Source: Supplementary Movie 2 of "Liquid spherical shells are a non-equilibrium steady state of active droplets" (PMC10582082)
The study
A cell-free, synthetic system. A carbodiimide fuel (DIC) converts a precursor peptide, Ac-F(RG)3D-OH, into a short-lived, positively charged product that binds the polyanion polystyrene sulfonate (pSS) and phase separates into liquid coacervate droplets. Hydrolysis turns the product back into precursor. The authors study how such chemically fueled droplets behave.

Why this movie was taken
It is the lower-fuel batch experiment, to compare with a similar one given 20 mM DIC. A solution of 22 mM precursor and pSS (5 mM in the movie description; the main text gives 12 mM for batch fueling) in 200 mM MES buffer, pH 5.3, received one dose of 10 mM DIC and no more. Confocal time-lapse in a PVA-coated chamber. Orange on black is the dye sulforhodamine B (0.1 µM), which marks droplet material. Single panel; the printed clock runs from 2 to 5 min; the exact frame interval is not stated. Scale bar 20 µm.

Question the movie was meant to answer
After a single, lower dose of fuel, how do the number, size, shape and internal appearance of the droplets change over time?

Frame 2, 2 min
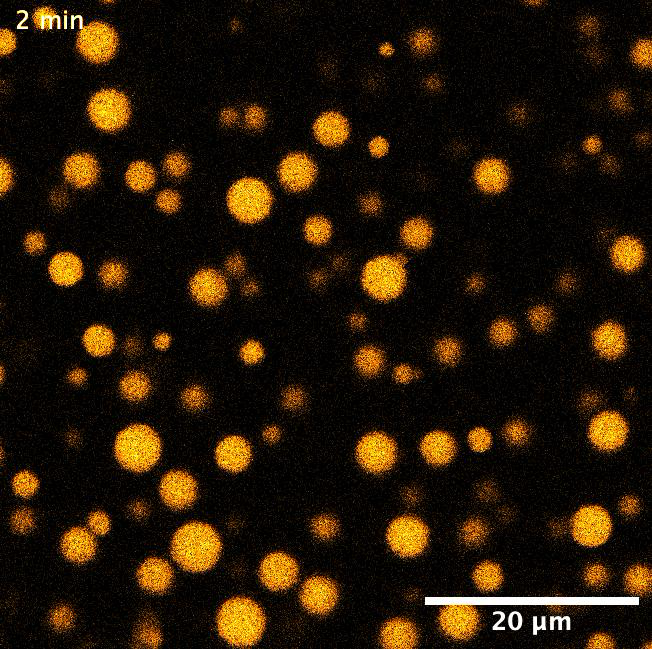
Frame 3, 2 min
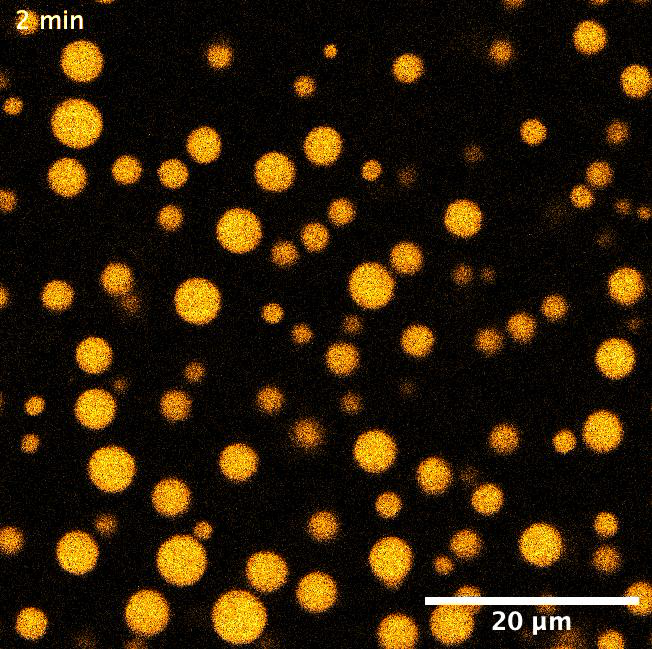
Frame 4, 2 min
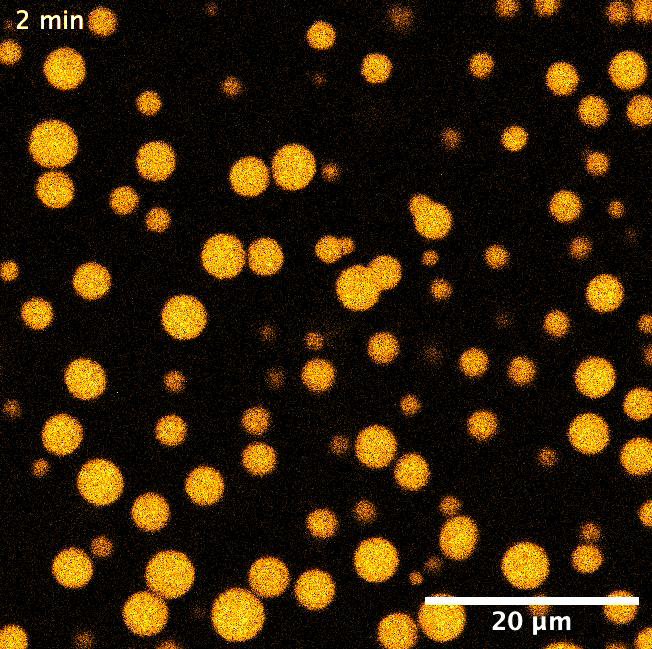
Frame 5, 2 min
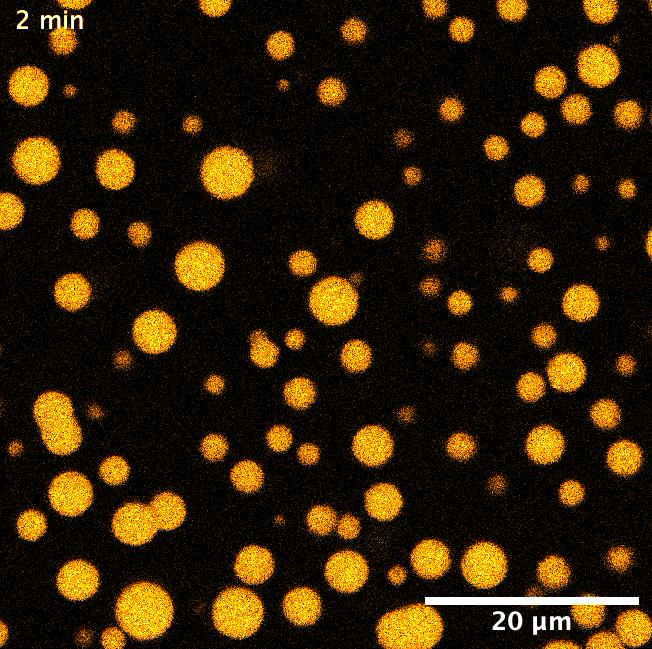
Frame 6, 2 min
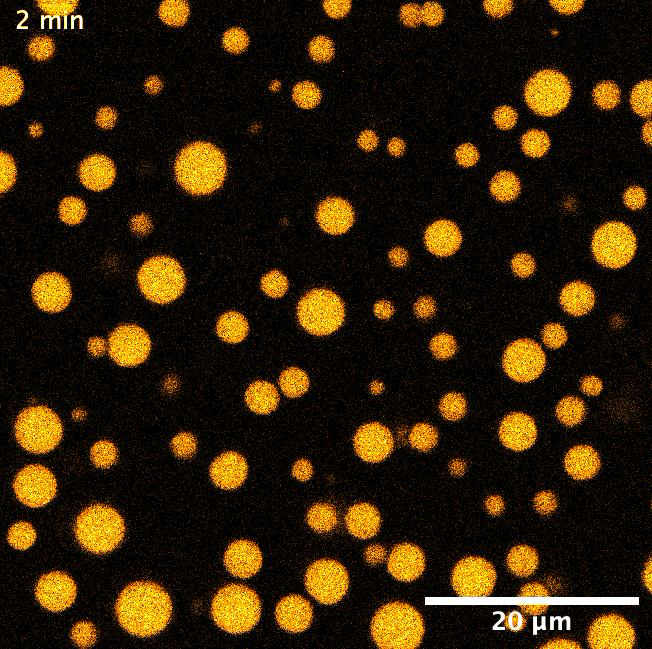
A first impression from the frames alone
A few droplets seem anchored to the chamber while the rest move freely, despite the PVA coating. Seen, estimated by eye: four droplets keep their mutual positions within a few tenths of a micrometre across many frames. Three are traceable from about frames 1 to 2, and the fourth stays put from about frame 6. They share only a slow upward displacement of about 2 µm over the movie, which looks like stage drift. Sharp droplets elsewhere move one to several µm between frames. Established: a free droplet of this size in water should diffuse about a micrometre in 10 s, even when slowed near a wall. Inference: these droplets adhere to defects in the PVA or to debris. The population would then be two classes, anchored and mobile, which the notes treat as one. At frames 17 to 18 the leftmost site holds a displaced droplet, perhaps because the anchored one let go while shrinking.

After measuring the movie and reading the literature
Five droplets stuck in place among drifting ones
In one film of short-lived synthetic droplets, five droplets keep their positions relative to one another for over two minutes while similarly large neighbours drift and jiggle past, most likely because they are stuck to the chamber surface, although the surface itself was never imaged.

The cause was not imaged: there is no z-stack or reflection image, so what follows shows that droplets are held, not what holds them.

The droplets in this movie are liquid, live for a few minutes and are meant to float free above a PVA-coated floor. Most do; five do not. A minimum projection, which keeps only what stays lit in one place, leaves five discs; randomly shifted frames leave none. They are 5 of 59 droplets wider than 2 µm at frame 10. The first reader named four. All ten mutual distances hold within 0.40-0.74 µm for 11-17 frames of about 10 s.

Large size does not explain it. With common motion removed, droplets of 4-6 µm step 0.16 µm at the sites and 1.49 µm elsewhere; free droplets in the same region step 1.62 µm. Single small steps do occur among free droplets, 16 of 176, so it is persistence that sets the five apart. The free droplets are also carried by a flow of up to 2 µm per frame, which the five ignore. Their small shared creep runs against that flow and is probably stage drift.

Site D gives one telling event. A moving droplet parks there at frame 6, then takes in a larger neighbour. The volumes add up, but the centre shifts 0.42 µm where 2.60 µm is expected.

A fixed surface is the likely holder (85%). A local flaw is favoured over uniform stickiness only modestly (55%): five random droplets would be this clustered with probability 0.0006-0.0018, but this is one field, judged afterwards. No debris remains at the sites. Dimming as the droplets shrink, expected if they sit on the floor, is mixed. Release at site C is possible; identity across the gap is open.

In the 20 mM movie, one droplet stays for 18 frames through an apparent fusion and then moves; shorter cases cannot be told from crowding. So anchoring repeats in 1 of 1 usable movie, by one strong case.

The paper does not report it. Supplementary Fig. 2, which shows this experiment, has stills and volumes only, and the analysis does not track. The kind of event is known: condensates stick to poorly passivated glass, and sparse anchors arrest round ones. What is new is an unintended case in a fuelled system on PVA. The anchored droplets shrink and vanish with the rest. It is a real caveat for tracking studies in these chambers, of modest wider interest.

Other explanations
Slow diffusion of large droplets near a wall: about 3%. Free droplets of 4-6 µm still step 1.49 µm after flow subtraction; but sites include the largest droplets, so the very top sizes have few controls.
Stage drift or repeated frames: <1%. Neighbours move in every frame.
Crowding: about 3% in Movie 2, where sites persist as the field empties; a serious rival for short cases in Movie 1 (residual step about 0.6-1.2 µm).
Uniform weak stickiness with chance arrest: about 30%. For: capture of D, possible release of C, temporary arrest in Movie 1. Against: clustering of the five.
Gel-like droplets: about 3%. D is round one frame after fusing.
Solid aggregate inside the droplet, itself stuck to the floor: about 10%; nothing bright is left afterwards.
These overlap: the 85% covers any attachment, including weak stickiness and stuck aggregates.

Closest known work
Nearest: PMC11145189 (opened in passages). Condensates adhere to imperfectly passivated glass; on PF127 they move and rotate freely; sparse biotin-NeutrAvidin anchors arrest them while they stay nearly round, and less mobile condensates are smaller, attributed to less coalescence. Same: round droplets held still against freely moving ones. Left as new here: anchoring that nobody intended, in the same field as mobile droplets, in a fuelled peptide-pSS system on PVA, with one fusion at a held site.
PMC12262706 (opened in passages): tethered vs untethered FUS condensates; tethering suppresses whole-droplet Brownian motion. Deliberate tethers, separate conditions.
PMC10582082 (source, opened): wetting of microreactors, not anchoring on PVA.
PMC8217494 (opened by keyword): says droplets need not be immobilised; no such case found. PMC9828839 (opened by keyword): no match.
PMC9400878 (not opened, abstract): fuel-driven droplets in microfluidic drops.

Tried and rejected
Nearest-neighbour linking on thresholded blobs broke at touching droplets; watershed segmentation was used instead. An object at (508,620) is scale-bar overlay, and a track at (560,643) beside the scale-bar lettering was not counted. A Movie 1 candidate at (157,547) moves 0.4-1.1 µm per step. Late immobile objects in Movie 1 are the debris cluster. Dimming as proof of floor contact: mixed, not used. B's growth at f6-9 could be fusion or a change of section, not used as a fusion test. The site tests have two failures: 2 of 43 site steps are not <0.4 µm, one of them 3.4-3.6 µm and probably a mislink. My first estimate of the shift at D's fusion (2.7 µm) was by hand; the computed value is 2.60 µm. Searches for pinning on PVA found no direct match.

